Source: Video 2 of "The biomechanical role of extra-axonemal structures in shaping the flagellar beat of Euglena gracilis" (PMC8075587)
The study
The authors image beating flagella of the single-celled alga Euglena gracilis (strain SAG 1224-5/27) and build a mechanical model of the flagellum. In the model an active axoneme, driven by dynein forces, is attached along its length to a passive elastic paraflagellar rod and beats in a viscous fluid.

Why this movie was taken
To set a real beating flagellum beside the simulated one. Left: transmitted brightfield micrograph of a living, unlabelled cell (grey levels only, no fluorescent marker), probably held by suction at the tip of a glass capillary; the paper filmed such cells at 1,000 frames per second with a 20X objective and 1.6X magnifier. Right: computer rendering of the model, with a green cell body and a thin flagellum at its top; the red oval is not labelled, but the paper uses the eyespot, a light-sensing organelle, to judge body orientation. The model uses a 28 µm flagellum and a 25 ms beat period; its rod stiffness was not measured but chosen to fit observed beats. No clock or scale bar is visible in the frames seen; playback speed is not stated. Whether the viewpoint changes later is unsure.

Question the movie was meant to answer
How do the shapes of the simulated flagellum compare with those of the real one during beating?

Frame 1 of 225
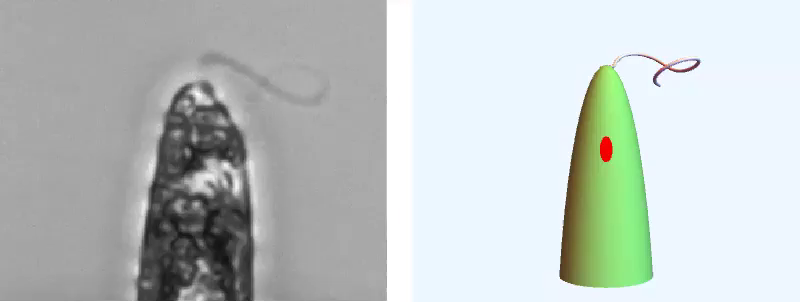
Euglena swims with one emergent flagellum, which grows out of a pocket at the cell's front end. Inside it, dynein motors slide the axoneme's microtubule doublets past one another, and structural constraints turn that sliding into bending. A paraflagellar rod runs alongside the axoneme, and in the model this passive elastic partner resists part of the deformation. Because the rod is attached off to one side, it probably helps turn what could be a flat wave into a twisted, three-dimensional one; in free cells, this "spinning lasso" beat pulls the cell forward while it rolls. Holding the body, probably by suction, lets the beat be followed without swimming. The test is whether motor forces, rod elasticity and fluid drag together can reproduce the living shapes.

Here the living flagellum leaves the anterior tip, arches over to one side and curls back into an open distal loop. The simulated flagellum takes a similar course, but its end visibly crosses its own shaft and continues beyond it. Such a crossing fits a non-planar curve, though in the living cell a single projection cannot give depth or handedness. One frame also shows no motion, so the beat's direction and timing remain open. The dark, granular body is probably packed with chloroplasts and paramylon stores.

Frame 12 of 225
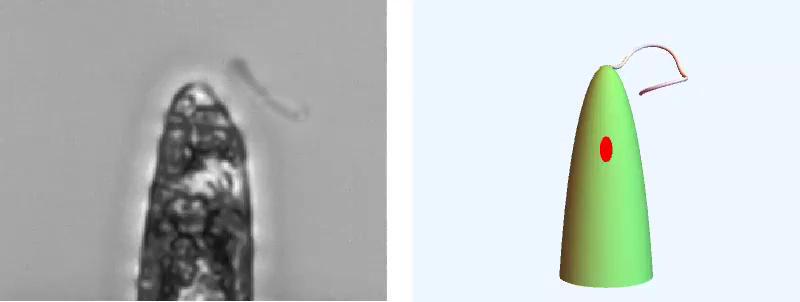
The flagellum is sweeping smoothly through part of its beat, and the bends shift along it while its length should stay the same. In the living cell, the open distal loop narrows to a hook and then to a nearly straight strand with a small hooked end. The visible flagellum also looks shorter and separated from the anterior tip. It has probably not shortened or broken; more likely, stretches turned along the line of sight or out of focus, which strengthens the case for a three-dimensional beat.

The model flagellum matches the loss of the loop, closing it into a sharp cusp, as a smooth space curve does when part points toward the viewer. Its proximal arch rounds up while its hooked end straightens, consistent with dynein-driven bends travelling from base to tip, though projection could mimic this. Its distal part still folds back visibly, unlike the living strand. Both bodies stay put, so the changes come from the flagellum, not cell rolling. Neither flagellum has returned to its starting shape.

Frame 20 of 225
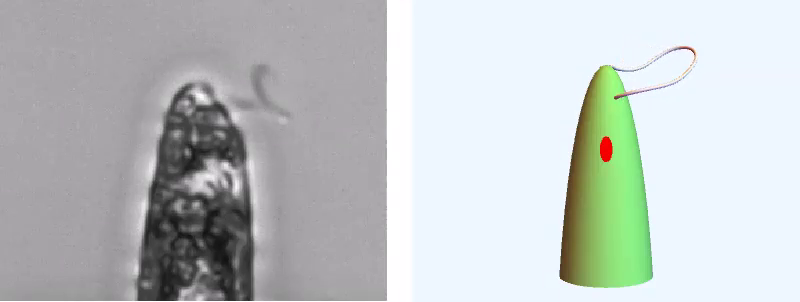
The flagellum keeps sweeping through its beat, with bending now redistributed along a shaft whose length probably does not change. In the living cell, the nearly straight strand curves into a J as its upper end curls outward, while its small far hook disappears. A short stretch darkens beside the cell's front flank, filling part of the earlier gap. This supports the idea that hidden parts had only turned along the line of sight or gone out of focus. This stretch could be the proximal shaft, or the distal end folding back toward the body; one projection cannot decide.

The model flagellum flattens near its base as its arch moves outward, as expected if dynein-driven bends travel toward the tip. Its cusp opens into a smooth curve, so that sharp corner was probably a projection effect. Its distal end now lies across the cell's flank, near the living short stretch, but the living strand's outward curl has no clear counterpart, so the match remains partial.

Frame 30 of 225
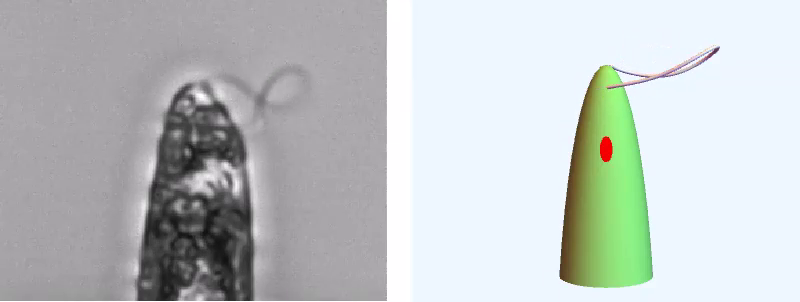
The flagellum is winding its outer half into a loop, probably because bending now continues out of the plane of view. In the living cell, the J-shaped strand curls outward and back until it appears to cross its own shaft. An arching stretch from the anterior tip now joins this loop, supporting the view that hidden parts had turned along the line of sight or gone out of focus. It also suggests that the earlier short stretch was proximal shaft, though a folded-back end remains possible.

The model flagellum reaches a crossing differently: its open fold flattens until the two limbs overlap, then they cross. In a real filament, one limb must pass in front of the other, as a three-dimensional beat allows. The dip near its base spreads outward, consistent with a bend travelling toward the tip, while its free end sweeps across the cell's front and then starts back. Both now cross themselves, but the living loop is wider and rounder, so shape or beat phase still differs.

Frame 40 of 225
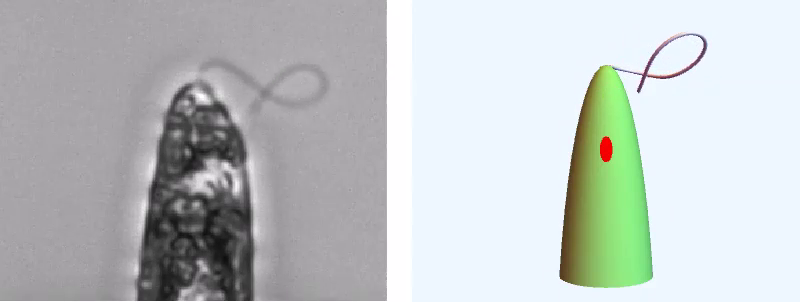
The flagellum is now carrying its bend as an open loop, as expected if dynein keeps driving curvature outward while the filament stays out of plane. In the living cell, the proximal arch rises and sharpens above the anterior tip, probably as a new bend forms near the base, while the loop moves outward and widens slightly. The shaft can now be traced from the tip, around the loop and through its own crossing to a free end beside the flank. The free end therefore lies below the crossing, apart from the shaft leaving the tip, so the short stretch that appeared beside the tip at frame 20 and has since joined this shaft was probably the proximal shaft returning into view.

The model's narrow fold opens steadily into a similar rounded loop, while its free end swings off the cell's front and clears the flank. The loops now match better, but the model leaves the tip almost straight, without the living arch. The remaining mismatch is therefore near the base, perhaps from a phase offset or from how the model anchors its flagellum.

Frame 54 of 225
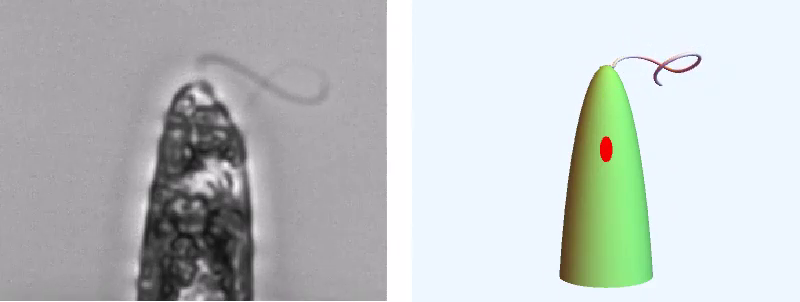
The flagellum is starting a new bend at its base while its outer loop probably tilts out of the plane of view. In the model, the almost straight shaft at the anterior tip rises into an arch, clearing the level of the tip at about frame 47. The loop flattens and the free end curls away from the flank. A new basal bend with older curvature running into the tip is what dynein-driven bending toward the tip would produce, and the flattening fits a coil turning edge-on.

In the living cell, the arch was already present and persists, while the shaft beyond it straightens. The outer bend stays dark, but the returning limb and free end fade until the crossing is barely traceable. That stretch has probably left the focal plane, since its neighbours stay sharp.

The model's late arch shows that it does make the missing basal bend, so part of the mismatch is timing. The outer loops closed within a few frames of each other, however, so a single phase offset does not explain why the base lags, and anchoring remains possible. An arch with a distal loop also recalls the starting shape, so a cycle may be nearly complete.

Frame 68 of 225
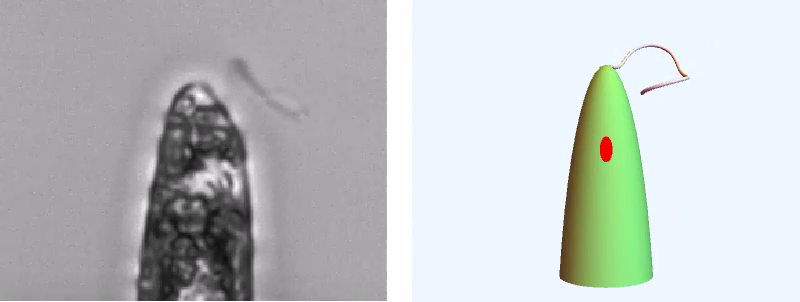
The model flagellum has completed about one beat and begun the next, returning to a high arch, sharp cusp and folded-back limb. The living shaft again shortens to a nearly straight strand with a small hooked end, separated from the anterior tip, but this image matches frame 12 down to its background grain. The living side has therefore begun replaying one recorded beat of 56 frames from frame 58, with a small jump in pose where the clip joins. Its return cannot show that living dynein cycles regularly. The model takes about 56.6 frames per beat, so the two are displayed at nearly the same rate, although their shapes still differ within it.

In the model, the basal arch grows and spreads outward while the loop flattens, loses its crossing and closes to a cusp, and the curled end straightens. This fits new curvature travelling toward the tip as older bends leave the end. In the living cell, the outer bend fades and its arch disappears gradually from the base outward. The strand's near end darkens into a short knob, probably where the shaft turns along the line of sight; defocus could contribute. The recovery of a continuous shaft later in this same beat, by frame 30, already argued against breakage.

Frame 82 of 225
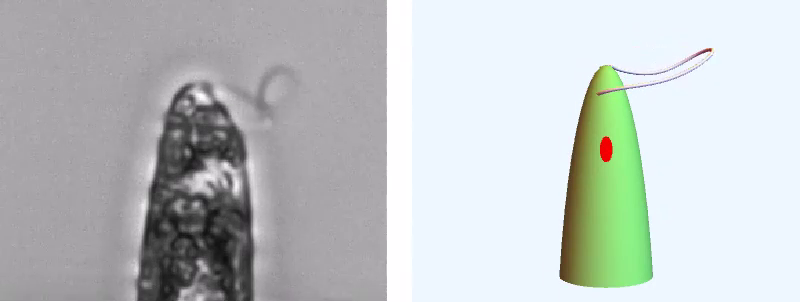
The model flagellum is passing through the middle of its second beat, with bends moving outward again, while the living side shows its one recorded beat a second time. In the living cell, the strand's knob unrolls into an outward curl and then a rounded loop, which fits a shaft that had pointed along the line of sight there. The faint stretch beside the anterior tip also darkens, and stays continuous with the shaft leaving the tip as it reaches the loop. It is therefore probably proximal shaft, tilting back into view.

In the model, the dip near the base widens outward as the arch moves away, consistent with dynein-driven curvature travelling toward the tip. Its cusp opens into a rounded bend, then the limbs close into a narrow fold, probably as the coil tilts edge-on. The model's return to its earlier shapes shows that its beat has settled into a steady cycle. The living loop is round while the model's is slender, but because the living images are the same ones as before, this is one comparison seen twice rather than a mismatch confirmed in a second living beat.

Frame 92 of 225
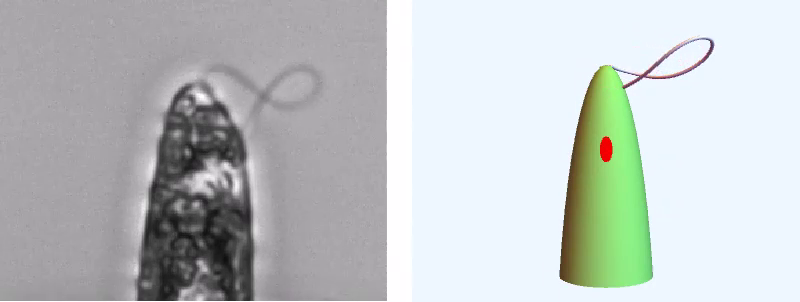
The flagellum is turning its outer coil to face the viewer, probably because bending and twist together carry the filament out of a single plane. In the model, the narrow fold flattens until its limbs overlap, then they cross and the loop opens steadily. The distal limb passes in front of the proximal one, and the free end withdraws from the cell's front to its flank. This resolves depth for the model but not for the living cell.

The living loop was already round and now widens outward, while the proximal shaft lifts into an arch. The free end emerges below the crossing, so the filament can be followed from base to end. This separates the two stretches near the flank, and supports proximal shaft for the one joining the anterior tip. These living images are those shown around frame 36 in the first replay, so they add no second beat. Within this one beat, the loops converge while the model's base still dips where the living shaft arches, placing the clearest mismatch near the base.

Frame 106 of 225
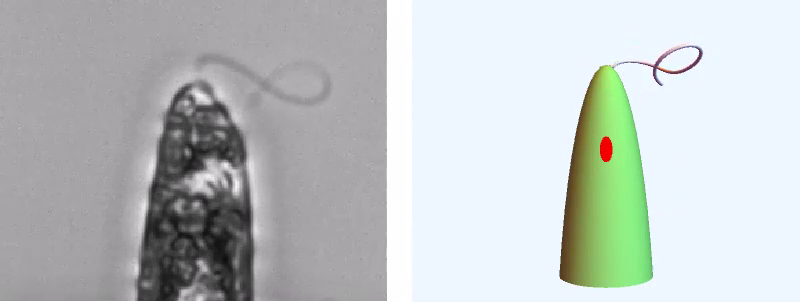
The flagellum is raising a basal bend while older curvature runs into its end, in the model as it did one beat earlier and in the living cell as a second showing of the same recorded beat. In the model, the loop first rounds out as the free end swings clear of the flank, then shrinks and flattens as that end curls outward. Only late in the interval, at about frame 103, does the dip at the base lift into an arch.

The living shaft already has its arch, and the stretch beyond it straightens as the loop shifts slightly outward. The returning limb fades and the free end shortens to a small dark spot near the flank, probably because the tip now points along the line of sight, though defocus may contribute.

The living limbs crossed only a few frames before the model's, but the living base rose roughly 12 to 20 frames earlier, a fifth to a third of the beat. Because the leads are unequal, one phase offset cannot account for both, so the shape of the basal bend probably differs too.

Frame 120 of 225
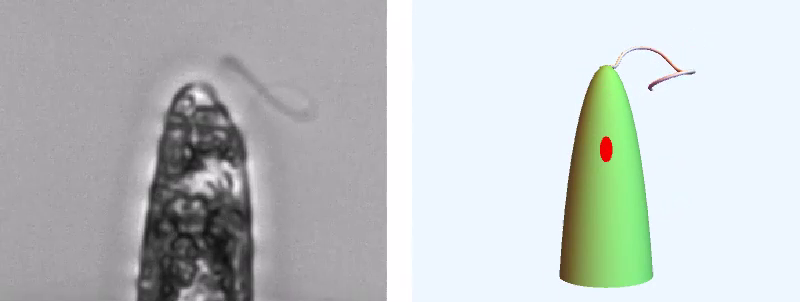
The flagellum is carrying its new bend away from the base while its outer coil turns edge-on. The model does this for the second time since frame 54; the living images after frame 114 are the third showing of one recorded beat, with a small jump where the clip restarts. In the model, the basal arch rises and broadens throughout, the loop flattens, and its crossing then closes to a cusp as the curled end straightens. New curvature moving toward the tip as an older coil tilts would give this order.

In the living cell, the spot near the flank fades first. The arch then disappears from the base outward, leaving a strand with a darkened near end and a narrow distal hook. The dark end again suggests that shaft there points along the line of sight, with the stretch nearer the body probably out of focus, an effect the rendering does not reproduce.

The model has shown no comparable detached strand in either beat, so three-dimensional shape, viewing angle or focus must contribute to the mismatch besides timing.

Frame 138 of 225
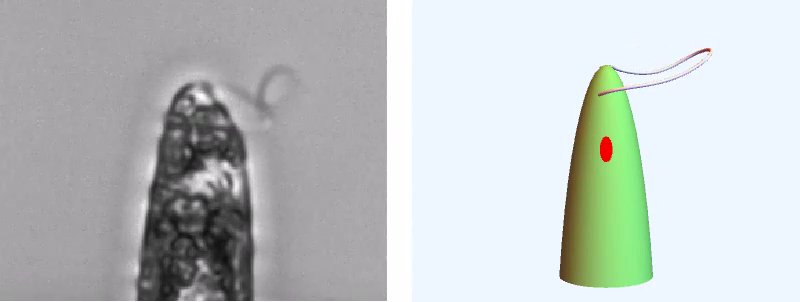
The model flagellum is passing through the middle of its beat a third time, closely retracing its earlier shapes; the living images also match, but only because one recorded beat is being replayed. On the model's 25 ms period, this interval is about 8 ms. At this scale drag swamps inertia, so the filament does not coast between shapes; motor, elastic and drag forces balance throughout.

In the model, a dip forms behind the basal arch and widens as the arch moves outward, fitting base-to-tip bending. Its sharp corner opens abruptly into a smooth bend, then the limbs narrow into a slender fold while the free end sweeps across the cell's front.

In the living cell, the distal hook shrinks to a spot as the dark near end thickens and unrolls into a loop. The faint stretch by the anterior tip darkens over the same interval until it meets this loop, as expected for proximal shaft returning into view. The living curl stays rounder than the model's fold, a difference in shape that near-equal display rates do not remove.

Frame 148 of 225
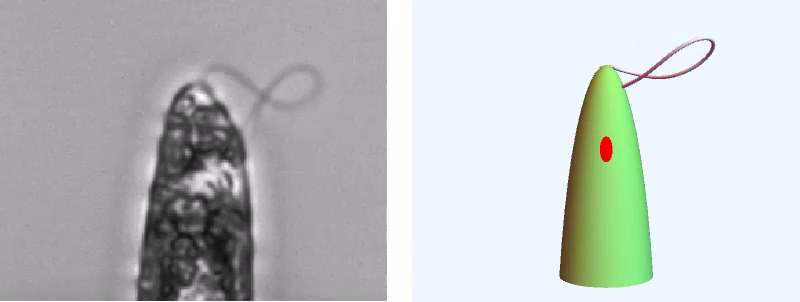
The flagellum is swinging its outer coil from edge-on to face-on, the model in its third beat and the living cell in a third showing of one recorded beat. In the model, whose dyneins act only in the axoneme, this shape probably arises because the attached off-axis rod resists bending and diverts part of it into twist; without the rod, the same dynein activity gives a planar beat (PMC8075576). Its fold closes until the limbs overlap, they cross, and a slender loop widens while the free end retreats from the cell's front to its flank.

The living loop is already curling closed when the interval begins. It then widens outward as the proximal shaft lifts into an arch and the free end emerges below the crossing.

The living limbs cross only a few frames before the model's, yet the living arch precedes the model's by more than ten, judging from the model's previous beat. One phase offset cannot explain such unequal leads, and basal bend shape probably differs too.

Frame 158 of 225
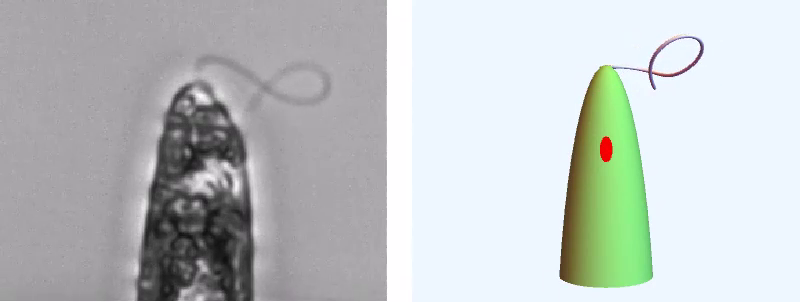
The flagellum is holding its outer coil face-on while curvature moves into its last stretch, probably because dynein-driven bending has now reached the tip. In the model, the loop shortens and rounds, its crossing moves outward, and the free end swings steadily clear of the flank, then starts to curl away from the cell. The dip at the base flattens to an almost straight shaft, which probably precedes the next basal bend.

The living flagellum changes far less. Its arch stays high above the anterior tip and its loop stretches slightly outward, while the free end shortens and fades, probably by tilting along the line of sight or leaving focus.

Sideways motion of a slender filament meets more drag than lengthwise motion, so such sweeps can push on the fluid even though the held body cannot advance. The model still lacks an arch ten frames after the living one was clear, now showing the longer basal lead directly in this beat.

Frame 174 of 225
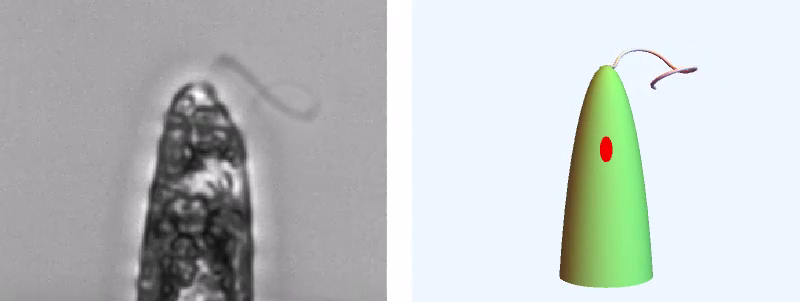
The flagellum is reversing its curvature near the base while its outer coil turns edge-on. In the model, the nearly straight basal shaft, dipped earlier, rises into a high arch, probably because the net sliding force there has changed direction. In real axonemes, dyneins on opposite sides are thought to take turns to make such a switch (PMC6249098). The older loop flattens throughout and its crossing moves outward. Late in the interval, it collapses almost to a cusp.

The living flagellum barely changes at first. Its returning limb then fades, the outer bend narrows toward a hook, and the basal part of its arch begins to disappear last. Distal and basal stretches therefore probably tilt or leave focus in sequence, which fits bends passing through a three-dimensional filament better than the whole flagellum swinging out of view. Part of the late change is a jump in pose at frame 170, where the recorded beat starts its fourth showing.

Since drag dissipates each stroke, living dyneins must spend ATP throughout even one such beat. The model again keeps its base visible where the living base fades, so that difference still stands for the single living beat available.

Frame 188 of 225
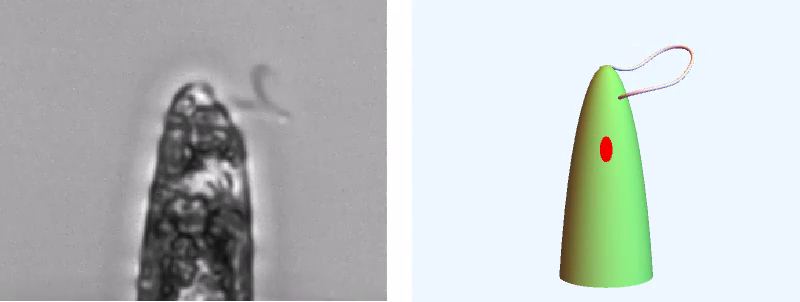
The flagellum is carrying its reversed basal curvature outward while its outer coil passes through the line of sight, the model in its fourth beat and the living cell in the fourth showing of one recorded beat. In the model, a dip forms at the base and broadens as the arch moves toward the tip, consistent with dyneins propagating both signs of bend. The small loop shrinks to a cusp, which then opens abruptly into a smooth bend although the rest of the filament moves steadily. Such a loop can vanish without the limbs touching, because it only requires part of a three-dimensional curve to point at the viewer.

The living strand shortens, its distal hook shrinks to a spot, and its near end thickens into a knob that unrolls into a curl. The stretch beside the front flank darkens and reaches the strand, probably as proximal shaft tilts back into view. So the living filament probably has two stretches along the line of sight, where the model shows one cusp: their bends differ in three-dimensional arrangement as well as in timing.

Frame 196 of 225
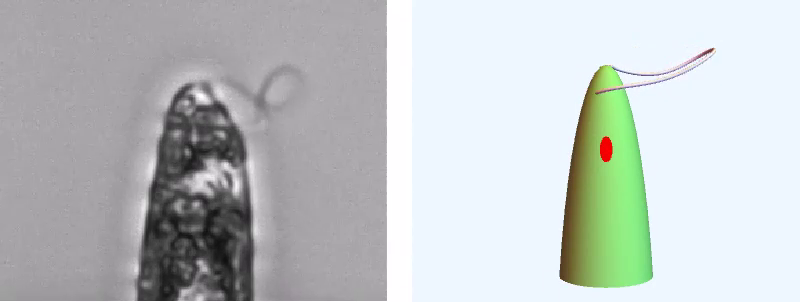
The flagellum is closing its outer coil, as bending and twist probably carry its distal half out of plane. In the living cell, whose recorded beat is here shown a fourth time, the curl bends back until it meets the shaft, forming a rounded loop that joins a faint stretch from the anterior tip, with a short piece emerging below the junction. This again fits proximal shaft returning into view.

In the model, the basal dip widens outward, consistent with bend propagation, while the distal bend narrows into a fold whose limbs nearly overlap. Its free end crosses further over the cell's front. The living coil therefore probably faces the viewer while the model's is still nearly edge-on. A different tilt could explain much of the round-versus-slender mismatch, without requiring different curvature.

Each image is held for two frames, so the abrupt cusp opening I stressed earlier spans a single rendered step, about 0.9 ms of model time. The bend may open smoothly within that step, and geometry alone need not make it sudden.

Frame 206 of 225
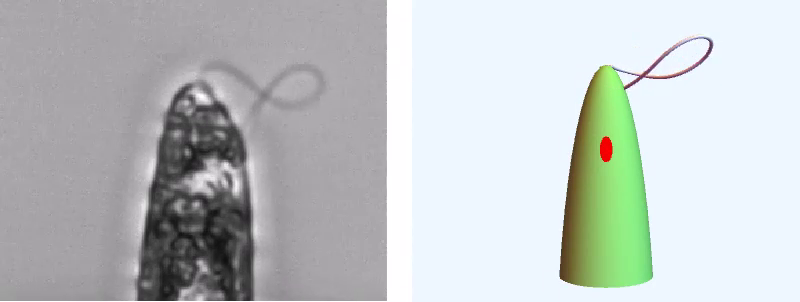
The flagellum is turning its outer coil face-on, probably as dynein-driven bending combines with twist from the off-axis rod; for the model this is a fourth beat, for the living cell the fourth showing of one. In the model, the fold's limbs first merge into a single curve, then the distal limb crosses in front of the proximal one and the loop opens steadily. The free end withdraws from the cell's front to its flank. A slender fold becoming a broad loop within ten frames supports the idea that much of the shape mismatch is tilt.

The living loop widens outward while its crossing barely shifts, the proximal shaft lifts into an arch and the free end clears below. The model's base still dips, so tilt of the outer coil alone cannot explain the basal mismatch.

The model's crossing moves slightly toward the base as its loop opens, although its bends travel toward the tip. A crossing marks only where limbs line up in projection, so its shifts are weak evidence of bend travel.

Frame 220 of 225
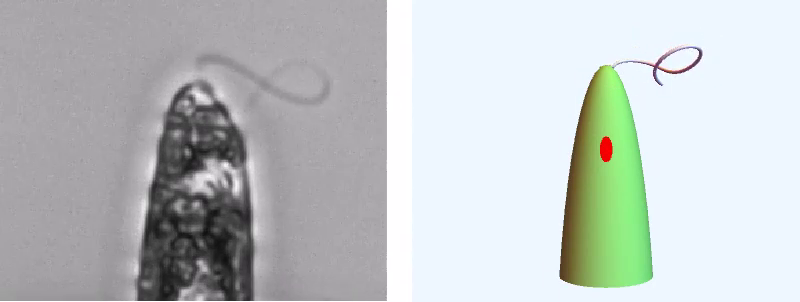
The flagellum is passing curvature into its free end while the next bend forms at its base. In the model, the last stretch is almost straight when it swings off the flank, then bows progressively and curls away from the cell. That curl is better evidence of dynein-driven bends reaching the tip than the loop's crossing was. The basal shaft flattens and then arches late, within a few frames. The loop shrinks as it does so, although filament length is fixed, so more of the model flagellum must be tilting along the line of sight.

The living arch was already up and barely changes. Its free end shortens to a spot and its returning limb then fades, probably by tilting or leaving focus.

The living base again leads by at least ten frames, about a fifth of a beat. The model has reproduced the arch-and-loop form in each of its four cycles, but all four comparisons use the same recorded living beat. The recurring basal mismatch therefore cannot show whether the model errs systematically or whether this one beat was unusual.

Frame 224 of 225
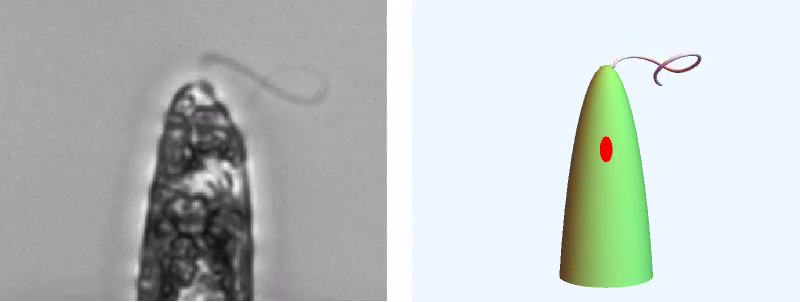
The flagellum is building its next basal bend while the older coil tilts away, and the movie stops as the recorded living beat ends its fourth showing. On the model's 25 ms period, this interval is only about 2 ms. In the model, the arch rises and rounds steadily, the loop flattens, and the free end hooks more tightly. Curvature is therefore growing at the base while the older bend runs out through the tip, as expected for dynein-driven waves.

The living shaft keeps its course, but its returning limb and then its outer bend pale, and the spot near the flank almost vanishes, probably through tilt or defocus. The arch's short downturn toward the anterior tip also shrinks, leaving a clearer gap.

Because that basal stretch is becoming hidden, the size of the living base's lead is only approximate. The model captures the overall arch-and-loop form of this one living beat, but its basal and three-dimensional shapes remain only partly matched, and how regularly the living flagellum beats is left untested.

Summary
Euglena's single emergent flagellum beats when dyneins slide axonemal microtubules and structural constraints turn sliding into bending. In the model, the off-axis elastic rod resists this and diverts part of it into twist, giving a non-planar wave (PMC8075576). The living flagellum arched to one side with an open outer loop (frame 1), shortened in view to a strand apparently detached from the cell (frame 12), then curled back into a loop joined to its base (frames 30–40) and regained the arch and loop by about frame 56. The living side is that one recorded beat, 56 frames long and shown four times: later images repeat the earlier ones down to their background grain, with a small jump in pose at frames 58, 114 and 170. The model repeated its own arch, cusp, narrow fold and loop about every 56.6 frames. Each image is held for two frames; one frame is about 0.44 ms on the model's 25 ms period. New basal arches and late curling of the model's free end fit base-to-tip bending. Tilt and defocus probably explain the living flagellum's disappearing stretches.

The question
The movie answers this partly, for one living beat. The shapes agree best when both flagella show an arch with a crossing distal loop (frames 1, 54, 224). They agree less well around frames 12 and 68, where the living flagellum is a hooked strand with a hidden base, while the model shows a complete arch and a cusp. Around frame 40 both have loops, but only the living base arches. The outer limbs cross within a few frames of each other, whereas the living base rises roughly 12 to 20 frames before the model's, a fifth to a third of the beat. One phase offset therefore cannot explain the mismatch; tilt, focus and basal shape may contribute. The nearly equal rates are no test of rhythm, since one living beat is replayed and playback may have been matched. One projection without overlaid traces gives no quantitative fit of shape. Since rod stiffness was chosen to fit observed beats, resemblance supports the mechanism without proving it.

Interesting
The living base arches early and then fades from view, unlike the model's. The real base may bend more out of plane, or be anchored differently. I am confident that this happens in the beat shown, but not of its cause or of how often it recurs. Holographic tracking, which can follow strongly non-planar flagella (PMC13288012), could recover its shape, and electron microscopy could show where rod attachment begins.

The flagellum stays on one side of the cell in this view. In the companion recording of the study (Video 1), views a quarter turn away show flagellum on both sides of the body, so the beat probably sweeps around one flank rather than lying flat beside it. A lasting curvature bias, from the rod or uneven dynein activity, could set this flank and assist steering; that cause is a guess. Measuring mean curvature in three dimensions, before and after light stimulation or rod-protein knockdown, would test it.

The recorded living beat spans about 28 images. If each is one exposure at 1,000 frames per second, it lasted about 28 ms, or 36 Hz, within the 20–40 Hz reported for Euglena (PMC11588070) and slightly slower than the model's 25 ms. Whether successive beats keep this timing or the basal lead is unknown here. Longer raw recordings at several fluid viscosities would test both, and their load dependence.

